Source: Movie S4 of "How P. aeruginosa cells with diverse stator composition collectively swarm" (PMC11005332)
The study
Pseudomonas aeruginosa has a single polar flagellum whose motor can be powered by two sets of stators, MotAB and MotCD. The authors compare wild-type PA14 with mutants that have only one stator set, in liquid, in crowded swarms and in simulations, to see how single-cell motility relates to swarming on soft agar.

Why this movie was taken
It is a sample of the diluted, confined condition. Cells taken from a swarm plate were diluted and placed in a film of nutrient liquid, about 1 to 2 µm thick, between 0.55% soft agar and a glass coverslip. Single panel, bright-field, 100× oil objective with 2× multiplier, high-speed camera; no fluorescent marker. The strain shown is not stated. The coloured lines are not explained in the caption; they are probably tracks of individual cells, with colours only telling tracks apart. The methods give 200 frames per second and 0.1 µm per pixel for this imaging, but the movie may be resized or resampled; no clock or scale bar is visible.

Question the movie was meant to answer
How do individual cells move in this thin layer when they are not crowded, and how do their paths and speeds vary?

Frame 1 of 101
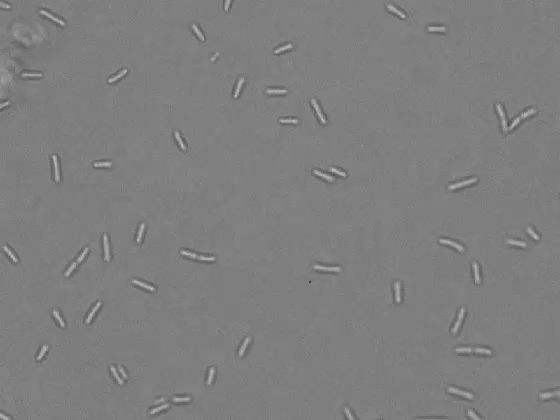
These are Pseudomonas aeruginosa rods, each normally driven by one helical flagellum at a pole. Ions flowing through stator units push on the rotor: MotAB and MotCD, both known to be proton-driven in this species, engage the same motor. In other work, either set supports swimming in liquid, while MotCD is needed for swarming once the agar is firmer than about 0.5% [PMC6759568]. Turning one way, the flagellum pushes the cell; reversing, it pulls the cell backward, so P. aeruginosa mostly changes heading by reversals and turns or pauses rather than by E. coli-like tumbles. The experiment asks how this motor performs when a film barely thicker than a cell holds each swimmer between agar and glass, without a crowd around it.

At this moment the population is sparse, and most cells have several body lengths of free liquid around them. Nearly all lie flat and in focus, as expected in so thin a film, and they point in all directions, with no swarm-like alignment. Several longer rods are pinched at mid-cell and a few sit end to end, so these swarm-derived cells were probably growing and dividing; a few others touch side by side or at an angle. The flagella are too thin to resolve here, and a single frame cannot show who is swimming, which strain this is, or which stators are engaged.

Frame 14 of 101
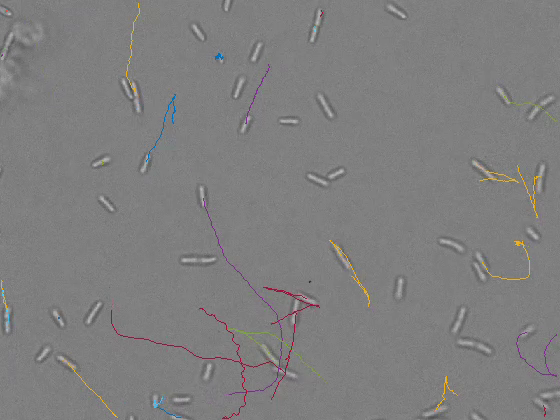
The population has split into active swimmers and cells that hardly move, although all share the same film. One swimmer has curved through about fifteen body lengths without turning back, its flagellar motor probably turning one way throughout. Others reverse: several run a few body lengths, stop and go back close to their own path, leaving narrow V-shaped tracks. This fits the motor switching between pushing and pulling, with the thin film limiting reorientation. Two of these reversals happen where cells come close together, so contact may also have contributed.

One cell first jittered beside a neighbour, then ran off along a hooked path and came alongside another, nearly still cell, so the same cell can switch from trapped to running. A pinched rod that had touched another cell at an angle is left alone when that cell swims off, and from about frame 7 it turns in one sense close to where it lay: thrust can spin a cell as well as move it. A zigzag track suggests a body wobbling against flagellar rotation, though tracking noise could add to it. Nearly still cells may be stuck to a surface, paused or without a working flagellum.

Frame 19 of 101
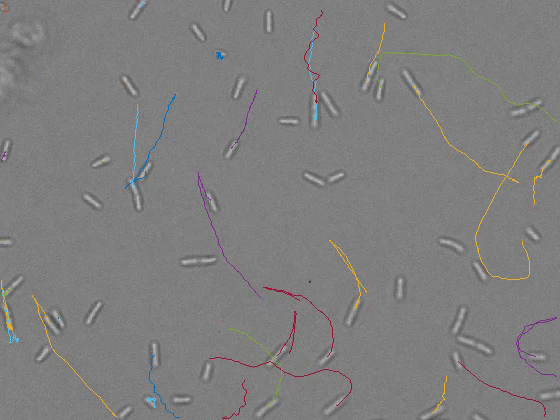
The motors keep propelling some cells in long runs while others turn back, and contact proves short-lived for one swimmer. The long curving runner now doubles back in open liquid, slowing near the turn and returning beside its old path. With no neighbour in reach, this reversal was probably flagellar motor switching rather than collision.

The hooked-path cell does not settle: it slips past its neighbour and curves away for several body lengths. Another swimmer runs steadily, then, on meeting an arriving cell, turns almost a right angle and ends up nearly parallel beside it. Rod-on-rod contact in the thin film, with continued thrust, could produce that alignment.

An end-to-end pair, probably still dividing, travels as one unit. Its trailing half swings more than its leading half, suggesting wobble or a flexible junction, though two tracks on one pair may exaggerate this. The long pinched rod keeps turning in the same sense with little net travel. Many other rods still barely move.

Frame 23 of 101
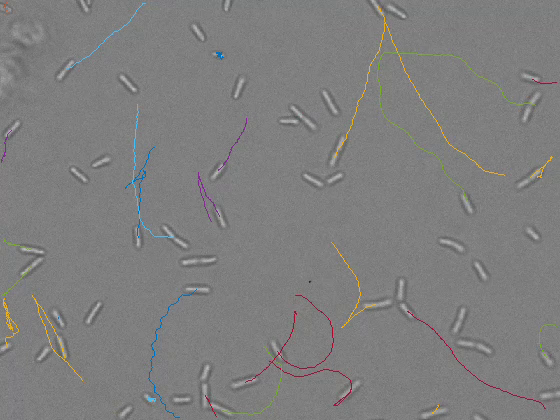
The motors drive cells at very different speeds in the same film, and some swimmers stop. The swimmer that had aligned beside an arriving cell breaks away at once and covers about six body lengths, while another tracked cell advances only about one. Their alignment was therefore brief, with thrust outlasting contact. The speed spread could come from motor torque, or from drag where a body lies close to agar or glass.

Two runners come to rest. The end-to-end pair that had been swimming swings round beside a short idle rod and lies still against it; another cell finishes a smooth hook, backs up slightly and stops in open liquid. Surface attachment or a motor pause could halt them, and it means that nearly still rods need not be unable to swim.

One repeat reverser backs out of its path at a steep angle with no neighbour in reach, so motor switching plus a turn is likely; it then swims toward a nearly still rod as another swimmer arrives. Elsewhere a swimmer is joined by a follower, the two bodies cross, and one veers sharply away while the other continues along its line, suggesting deflection by contact.

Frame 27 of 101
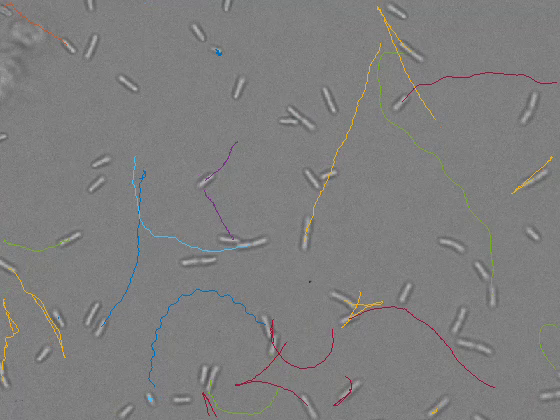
The swimmers now act as probes of their nearly still neighbours, showing that not all are held alike. A second travelling end-to-end pair, not the one that has just settled, drives between two idle rods that sat in a V; both swing aside and change angle as it passes, one then swinging partly back. So those two were not firmly stuck along their length, and body contact or flow from the pair probably moved them. By contrast, a long pinched rod stays put while another pinched swimmer turns along its side and slides past, consistent with stronger adhesion or simply gentler contact. Beyond it, that swimmer meets an arriving cell, which swings nearly parallel.

Reversals continue with and without neighbours. One curving swimmer backs out of its path at a sharp angle with no touching cell, again favouring motor switching. Another backs up about one body length as a second zigzag swimmer arrives; switching or a push could explain that. A clear zigzag in another cell, kept up around a long arc, makes sustained body wobble more likely than random tracking noise.

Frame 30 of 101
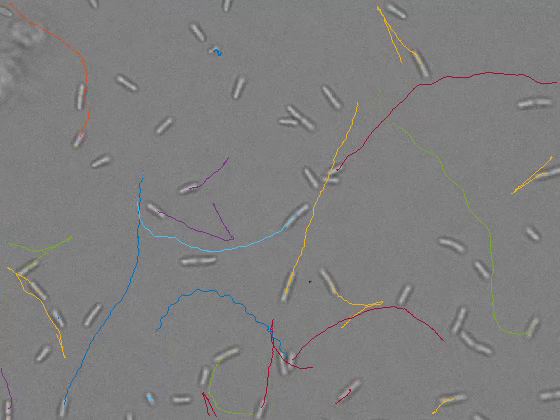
Flagellar thrust keeps producing rotation as well as runs: the long pinched rod, out of contact with its neighbours, pivots through another 120° or so while its centre moves little. It has turned in the same sense since the first frames, by more than two full turns, so its torque is sustained rather than a passing push. It may be tethered near its middle, or its two daughter halves may each drive a flagellum in opposition; the frames cannot separate these.

Contact and reversal also combine. The arriving cell that swung parallel beside a passing swimmer now backs away about four body lengths on a new heading, while that swimmer continues, so a collision can set the direction of the next run. The cell that backed up as the zigzag swimmer arrived keeps going for about three more body lengths, leaving it behind; this favours motor switching over a simple push. Two other cells reverse without touching a neighbour.

An arriving swimmer swings one of the two loosely held rods again. Elsewhere an untracked rod runs several body lengths, so lacking a track does not mean lacking propulsion.

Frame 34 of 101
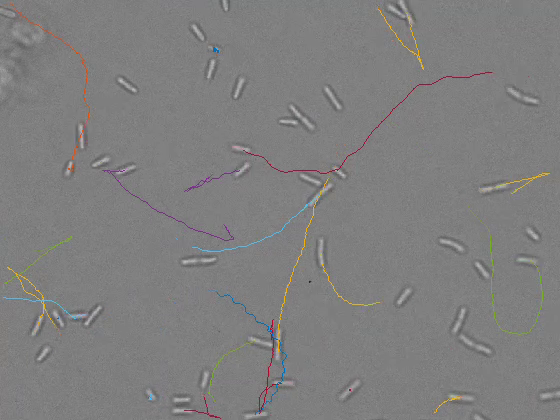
Thrust carries swimmers through contacts whose outcome depends on how firmly the neighbour is held. One swimmer slips through the loosely held pair, swings both rods again and runs on for several body lengths. A newcomer at the other side of the field turns along an idle rod, slides past it and comes up against a second, yet neither idle rod moves, so those two are probably attached more strongly.

Another newcomer, a short rod, runs in and stops close to an idle one, adding to the cells that have swum in and come to rest. Elsewhere a swimmer runs up to a nearly still rod, swings as they touch, then backs off about a body length: contact-triggered or coincidental motor switching could explain this. Another cell reverses with no neighbour in reach.

One tracked runner instead sweeps smoothly through more than a half-turn in open liquid without backing up, consistent with flagellar and body rotation near a surface bending its path; P. aeruginosa is known to follow circular paths beside glass [PMC6759568].

The pivoting pinched rod keeps turning the same way by nearly another half-turn.

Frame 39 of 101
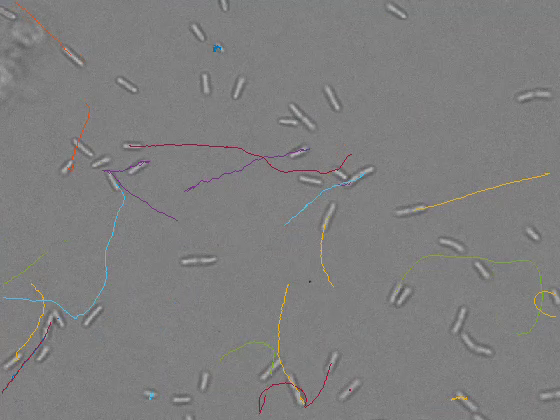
The flagellar motors are driving sustained one-sided turns as well as straight runs. The runner that swept through a half-turn keeps bending the same way, closing almost a full change of heading before drawing alongside an idle rod. A newcomer at the field's edge makes a much tighter loop in the opposite sense. In other bacteria, a nearby surface bends swimming into circles; opposite senses could reflect swimming near glass versus agar, or pushing versus pulling.

Contact again redirects swimmers. One running into a long swimmer's side swings round and briefly falls in line behind it; another near that swimmer's front turns sharply and leaves, perhaps by reversing. The newcomer that came up against a second idle rod slides along it and runs several body lengths more, so it was deflected, not trapped.

The pinched rod pivots more than another half-turn at a fairly steady rate, while one untouched swimmer advances only about a body length.

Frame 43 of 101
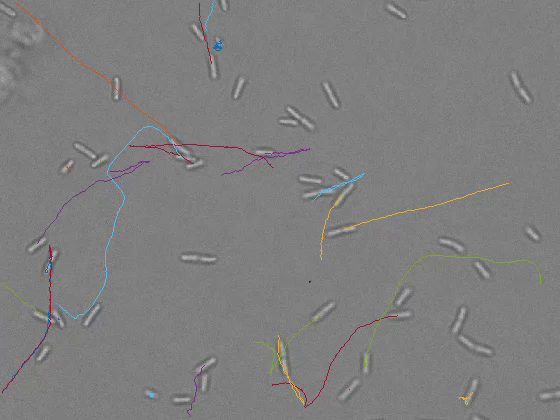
Flagellar thrust is now both mixing the population and retracing old paths. A long straight runner slides past a nearly still rod and continues almost on course, while the rod is swung by roughly 50°; it was therefore only loosely held. Farther on, that runner meets a swimmer that had slipped between two cells and curved over, plus a third that had just reversed in open liquid. They end up close together, without having settled.

Reversals are frequent. The long swimmer struck earlier backs along its own path, and the cell beside it runs off the other way, consistent with motor switching, perhaps prompted by contact. The untracked rod that had run several body lengths around frame 30, then dawdled beside an idle cell, swims off to the field's edge, so one cell can alternate between running and near-rest.

The steadily curving runner leaves its idle neighbour on a nearly straight path, so its bending was not fixed; its distance from a surface may have changed. The isolated pinched rod pivots by more than another quarter-turn in the same sense.

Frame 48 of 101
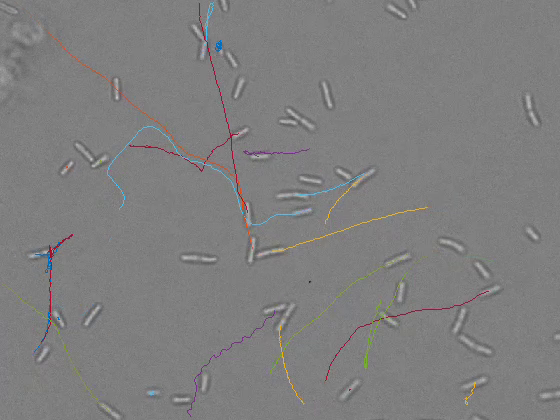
Flagellar thrust briefly organises three swimmers into a common stream, although they are too sparse to form a lasting raft. The long straight runner and the curved-over swimmer leave together, nearly touching side by side, and bend together through a large turn. Steric contact, perhaps with flow between them, probably couples their headings. The pair soon splits: one turns sharply away while the other runs on to the slower swimmer. Another runner then falls in along the same path behind it, too far back for contact, so chance is as likely as flow. The third cell of the meeting reverses again onto a new heading.

A swimmer leaves an idle neighbour with a regular zigzag, supporting body wobble, until it meets another swimmer.

The pinched rod makes about another half-turn, completing some four turns in one sense since it began, and then stops within a single frame, rocking back by about 20°. Its centre had wandered by about half its length while it spun, so a fixed mid-body tether is unlikely and opposed or off-axis thrust fits better. Sudden surface attachment or a motor stop could end it.

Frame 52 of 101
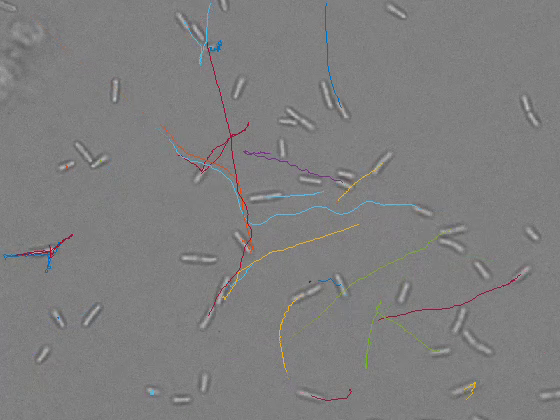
Flagellar thrust breaks the common stream apart. Its front runner, the follower and an oncoming swimmer meet; the follower and the oncoming cell then leave nearly parallel, while the third swings round and stays behind. Contact probably set the new headings. The swimmer that had left the stream runs about five body lengths with its body swinging alternately to each side; in open liquid, this suggests an off-axis, helical swimming motion.

The zigzag swimmer slides past an end-to-end pair, then turns almost crosswise ahead of it as the pair itself curves. Other runners slide along idle rods without moving them.

Reversals remain frequent: the third cell of the earlier meeting turns back yet again, retracing its path, and another shuttles left and back, consistent with repeated motor switching. An isolated rod swings, then departs; this is the cell that hooked in and stopped near frame 20, so it ran, rested for about 28 frames and ran again. The formerly spinning pinched rod does the opposite: it now lies still, neither turning nor drifting. Rest and running are thus temporary states of the same cells.

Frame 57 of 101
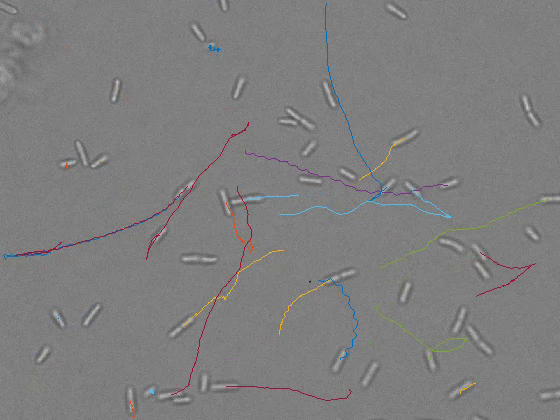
The flagellar motors now reverse in several cells, most of which had been running well. The helically swinging swimmer backs out at a sharp angle in open liquid, as does another runner farther along, so motor switching without collision is the simplest reading. The cell that had shuttled back and forth instead commits to a run of about six body lengths, so frequent reversal was not a fixed trait of that cell. It passes close to the repeat reverser, which soon turns back along its path; contact or flow may have helped, but that cell also reversed without help.

An untracked short rod swims about three body lengths, reverses and returns near its start, so comparing only its end positions would miss most of its movement.

The zigzag swimmer leaves the end-to-end pair with its wobble intact, while the pair, still moving as one, advances more slowly. Elsewhere, two slower cells meet end to side.

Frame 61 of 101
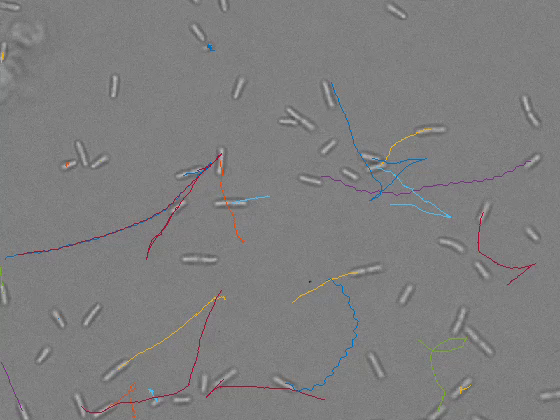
Encounters now end in release or reversal. The two slower cells that met end to side separate at once, one sliding ahead by about two body lengths while the other moves slowly through the spot it vacated, so their contact was no bond. A runner turns along a nearly still rod and overshoots it by about a body length, then backs out on a new heading; the rod itself does not move, so it is probably firmly attached. Another runner comes up against the side of the cell that is sliding ahead, then swings and backs off about a body length, while that cell keeps creeping on; motor switching could explain both retreats, perhaps prompted by contact.

The straight runner reverses twice, once in open liquid, and ends beside the helically swinging swimmer, which has kept to its new heading since backing out. The swimmer that had left the end-to-end pair still wobbles while bending the same way, consistent with steady flagellar rotation near a surface. An untouched rod pivots by roughly 50°, by its own thrust or by flow.

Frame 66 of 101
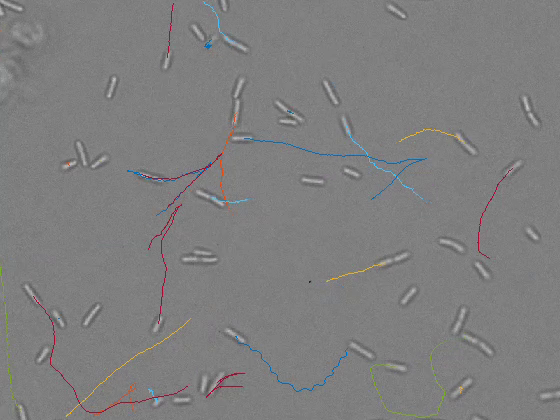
The flagellar motors turn apparently minor movers into long-distance travellers. An untracked short rod runs steadily for roughly nine of its own body lengths, passes close to a long rod and draws up parallel to an idle one; whether it will stay is unclear. A cell that had doubled back along its V-shaped path reverses in open liquid, then runs over five body lengths, favouring motor switching.

Another swimmer threads past two idle rods, bending beside each without visibly moving them, so these are probably held firmly. Elsewhere a swimmer comes up pole to pole with an idle rod. End-to-end arrangement can therefore arise by encounter, and alone is weak evidence for division.

One runner bends first one way, then the other, so curvature sense is not fixed in a cell; switching or a changed distance from a surface could explain this. It turns sharply on reaching a rod that had already swung before contact. The zigzag swimmer keeps bending the same way.

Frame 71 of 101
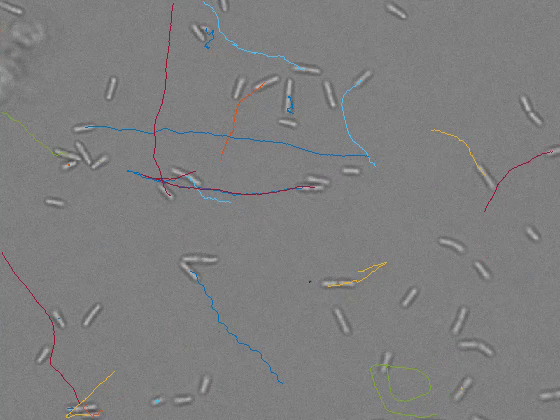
Steady flagellar thrust now gives some cells straight runs and others tight circles. Two runners cross the film almost straight for about six to seven body lengths, while another tracked swimmer makes only about two. The looping swimmer keeps turning the same way and closes a smaller circle across its own path, as expected if a nearby surface bends its swimming without a reversal.

A long pinched cell, or end-to-end pair, backs out of its path in open liquid as one unit. One flagellum may dominate, or two may act together; the frames cannot tell.

The pole-to-pole encounter proves brief: the swimmer slides along the idle rod and leaves without shifting it. The short rod that drew up beside a long idle one hardly pauses: it tilts away at once and swims off about seven body lengths, before the zigzag swimmer arrives and swings against the long rod's end. Elsewhere the pair that swam in and settled near frame 22 stirs after some 40 frames at rest: it pivots by roughly 50° and separates from its short neighbour with no swimmer touching it, probably by its own thrust.

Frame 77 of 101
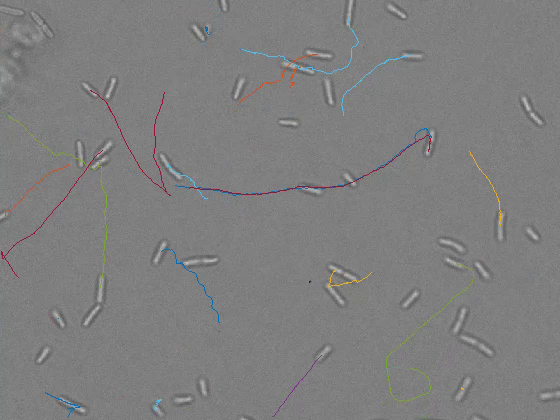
Contact now changes headings on both sides of an encounter. A swimmer runs up to the pair that had just pivoted away from its short neighbour; the two lie parallel and turn together through roughly 90° before starting to slide apart. The pair was no longer firmly held, and steric alignment with off-centre thrust could supply the torque. The central runner likewise swings a short rod by roughly 50° as it passes, then slows and hooks sharply in open liquid, so its own motor or body rotation probably made that turn.

The looping swimmer leaves its circle with one abrupt turn, runs straight for four to five body lengths, then turns sharply at an idle rod that barely moves. Its tight curvature was thus a temporary state, perhaps ended by motor switching or a changed surface distance.

Another runner backs away from the long pinched rod for about five body lengths. The short rod that swam in and stopped near frame 31 leaves its idle neighbours just after one swimmer threads through them, ending a rest of some 40 frames, while the zigzag swimmer rounds its neighbour's end slowly, consistent with contact drag.

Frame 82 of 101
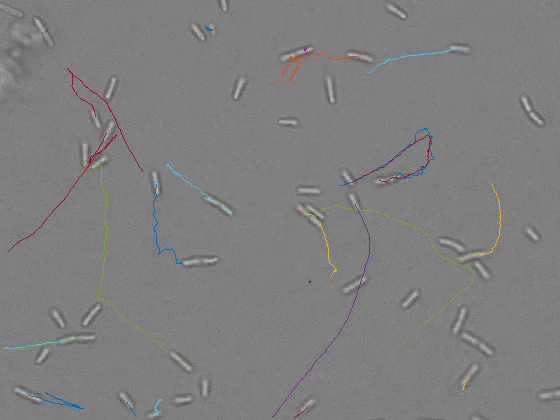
Flagellar motors switch direction or free cells from contact, so several swimmers leave their neighbours within one short interval. The long pinched rod, just left by the other runner, retraces its own path as one unit for about two lengths. The swimmer beyond it turns back in open liquid. Both reversals fit motor switching.

The two rods that turned together slide fully apart, confirming that their alignment was temporary. Elsewhere, a V-shaped contact opens: one cell swings upright and runs off, while the other pivots through roughly 80°, partly before a fast runner passes. The departing cell then meets the former looping swimmer, which has run about six body lengths, and they come to lie side by side.

After its hook, the central runner returns more slowly on a jagged path. A push–pull switch or closer surface contact could explain this. The zigzag swimmer, clear of its neighbour, moves faster again with its wobble intact, supporting contact drag as the earlier brake.

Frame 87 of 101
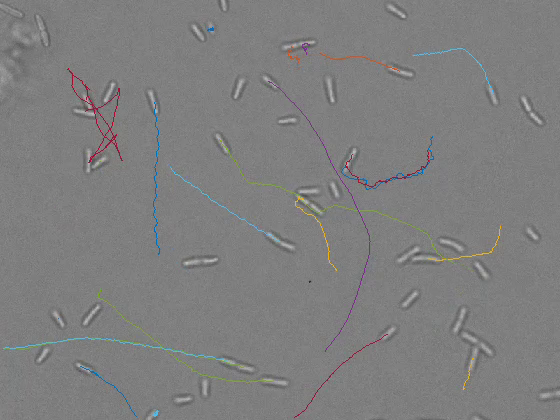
Flagellar thrust breaks another brief pairing. The former looping swimmer slides out of its side-by-side contact and runs about five body lengths, bending twice, while its partner stays beside an idle rod. Long runs also move neighbours: one runner covers about seven body lengths, brushing an upright rod that ends up shifted by close to its own length, probably through contact or flow. An untracked rod along that runner's earlier path swims off by about two to three body lengths, again showing that rest can be temporary.

The zigzag swimmer now runs nearly straight with its wobble intact, so wobble and persistent curving are separable. A long cell or end-to-end pair travels over four of its own lengths as one unit, so length does not prevent sustained swimming. By contrast, the jagged central runner slows and swings steeply near the displaced rod. In the left cluster, a swimmer turns back beside an upright rod onto a new heading, perhaps combining motor switching and contact.

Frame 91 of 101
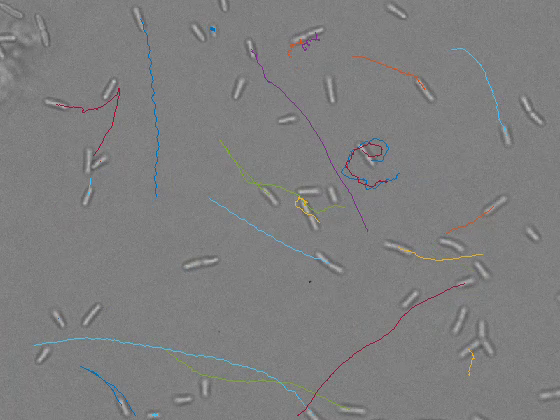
Flagellar thrust turns the slow central runner almost on the spot: in open liquid it closes a loop only about one body length across, swinging through most of a full turn in one sense. A steady off-axis force, perhaps with part of the body dragging on a surface, fits better than a single reversal.

Two other cells back up close to their own paths without a touching neighbour, again favouring motor switching. An untracked rod slides past a curved idle cell without moving it and runs about four body lengths, while the runner beside it advances more slowly the opposite way.

At another contact, an arriving swimmer swings as the upper member of an end-to-end pair also tilts upright, showing a flexible junction or separate cells. In the left cluster, the swimmer that had turned back beside an upright rod keeps running sideways, so its new heading lasts, while a second cell retraces its path, slides through a V-shaped pair and leaves beyond it. The zigzag swimmer keeps its wobble and nearly straight heading.

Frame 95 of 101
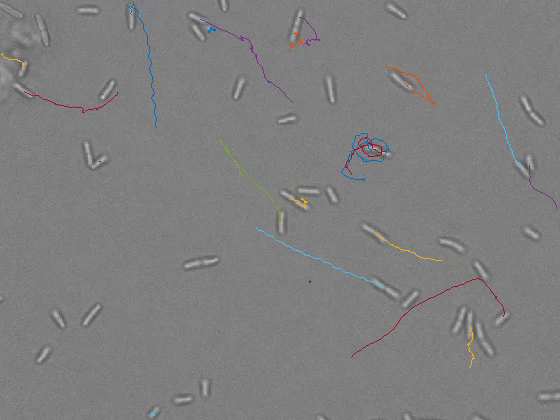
Flagellar thrust keeps the slow central runner circling: it adds about one more loop, still roughly a body length across and in open liquid. Its off-axis force or surface drag is therefore sustained, not a passing turn.

Other cells reorient abruptly. One overshoots, then backs up beside its own path with no neighbour in reach, favouring motor switching. The swimmer leaving the V-shaped contact instead bends sharply in open liquid and leaves the field, its body swinging onto the new heading. The zigzag swimmer appears to turn back at the field's edge, its first likely reversal after a long one-way run.

Contact still steers others. A runner turns almost a right angle at an idle rod that barely moves. The cell that met the end-to-end pair slides between it and another rod, nearly parallel to both; the pair stays joined as its upper member tilts back, favouring a flexible junction. A long pinched rod pivots by roughly 50° untouched.

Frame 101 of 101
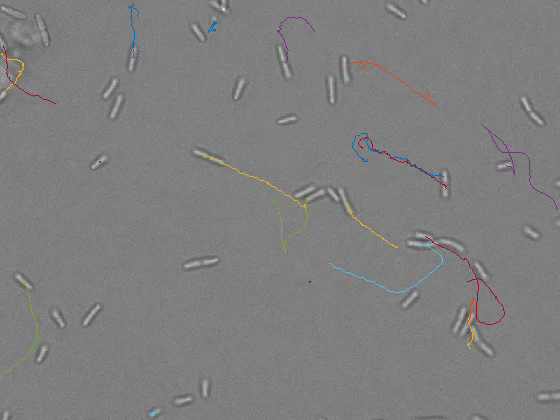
The flagellar motors end the movie as they began, with runs, turns and brief encounters rather than collective motion. The central runner leaves its tight circles and moves nearly straight for about three body lengths before swinging upright in open liquid. Its circling was therefore a temporary state, perhaps lost when surface drag was released or the motor switched. The zigzag swimmer retraces beside its old path, confirming its reversal, but more slowly; away from walls this species pushes and pulls at equal speed [PMC4817248], so nearby surfaces may matter, though one cell cannot show it.

The right-angle runner loops back past its idle rod and meets a swimmer just deflected by another; both end nearly parallel beside a curved idle cell that barely moves. Another runner hooks back in open liquid and swings an idle rod on arrival. One member of a long-resting V, itself a swimmer that drifted in around frame 35, swims off about two body lengths.

Confinement thus leaves these cells highly varied in path and speed, but with strain and stators unknown, the cause remains open.

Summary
*P. aeruginosa* rods swim when stators drive a polar flagellum, and reversing the motor turns a push into a pull. Times are frame numbers. A fast cell covers about a body length per frame, roughly 400 µm/s at 200 frames per second if a body length is about 2 µm, against about 59 µm/s for runs elsewhere [PMC6759568], so the movie was probably resampled.

Sparse cells begin in all directions (frame 1). By frame 14 some swim while others hardly move, V-shaped tracks in open liquid suggest motor reversals, and a pinched rod has begun to spin. Around frames 22–36 several swimmers come to rest. Between frames 27 and 34 swimmers swing some idle rods but not others, implying unequal attachment. Three swimmers share a path around frame 48, then scatter by frame 52; at frame 48 the spinning rod stops abruptly and stays fixed. Reversals occur throughout. One cell circles around frame 71 and runs straight by 77; another turns in loops about a body length across during frames 87–95, then runs nearly straight before frame 101. Contacts deflect and briefly align cells, but no lasting group forms.

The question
The movie answers this partly. Uncrowded cells run straight, curve, zigzag, loop, spin, retrace their paths or hardly move; at any moment about half of the bodies barely shift. Neighbouring cells differ in speed: between frames 19 and 23 one covers about six body lengths and another about one. Individuals also change: the central runner slows and circles, then runs again (frames 77–101). Many reversals occur without contact, so crowding is not required for reorientation. Some cells carry two tracks and others none, so the tracks do not sample the population evenly. Without a reliable clock or scale, absolute speeds and reversal rates remain unknown. With no named strain or comparison, stator effects cannot be judged.

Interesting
Rest and running interchange in both directions. Swimmers settle and later leave: a hooking cell rests over frames 22–49, an end-to-end pair over 22–65, a short rod over 31–73, and a V member over about 36–95. About a dozen other rods never leave, and some stay put when struck. This could reflect weak adhesion or motor pausing. Confidence: high for the switches, moderate for unequal attachment. Test: compare pilus and adhesin mutants, and image the flagellum of resting cells.

One pinched rod makes about four turns in one sense (frames 7–47) while its centre wanders, then locks within a frame and stays to the end. Two daughter flagella in opposition, or off-axis thrust, could spin it; attachment or a motor stop could halt it. Other pinched rods or pairs swim or reverse as one unit (frames 14–22, 16–27, 67, 77–82). Confidence: high for the spin and stop, moderate that these are dividing cells, low about flagellum number. Test: label flagella and membrane, and follow cells through division.

Tight circling is temporary. Two cells circle, then run straight (frames 71–77 and 91–101). Distance to agar or glass, or motor switching, may set curvature. Confidence: high for the change, low for the cause. Test: track body height and a labelled flagellum together.

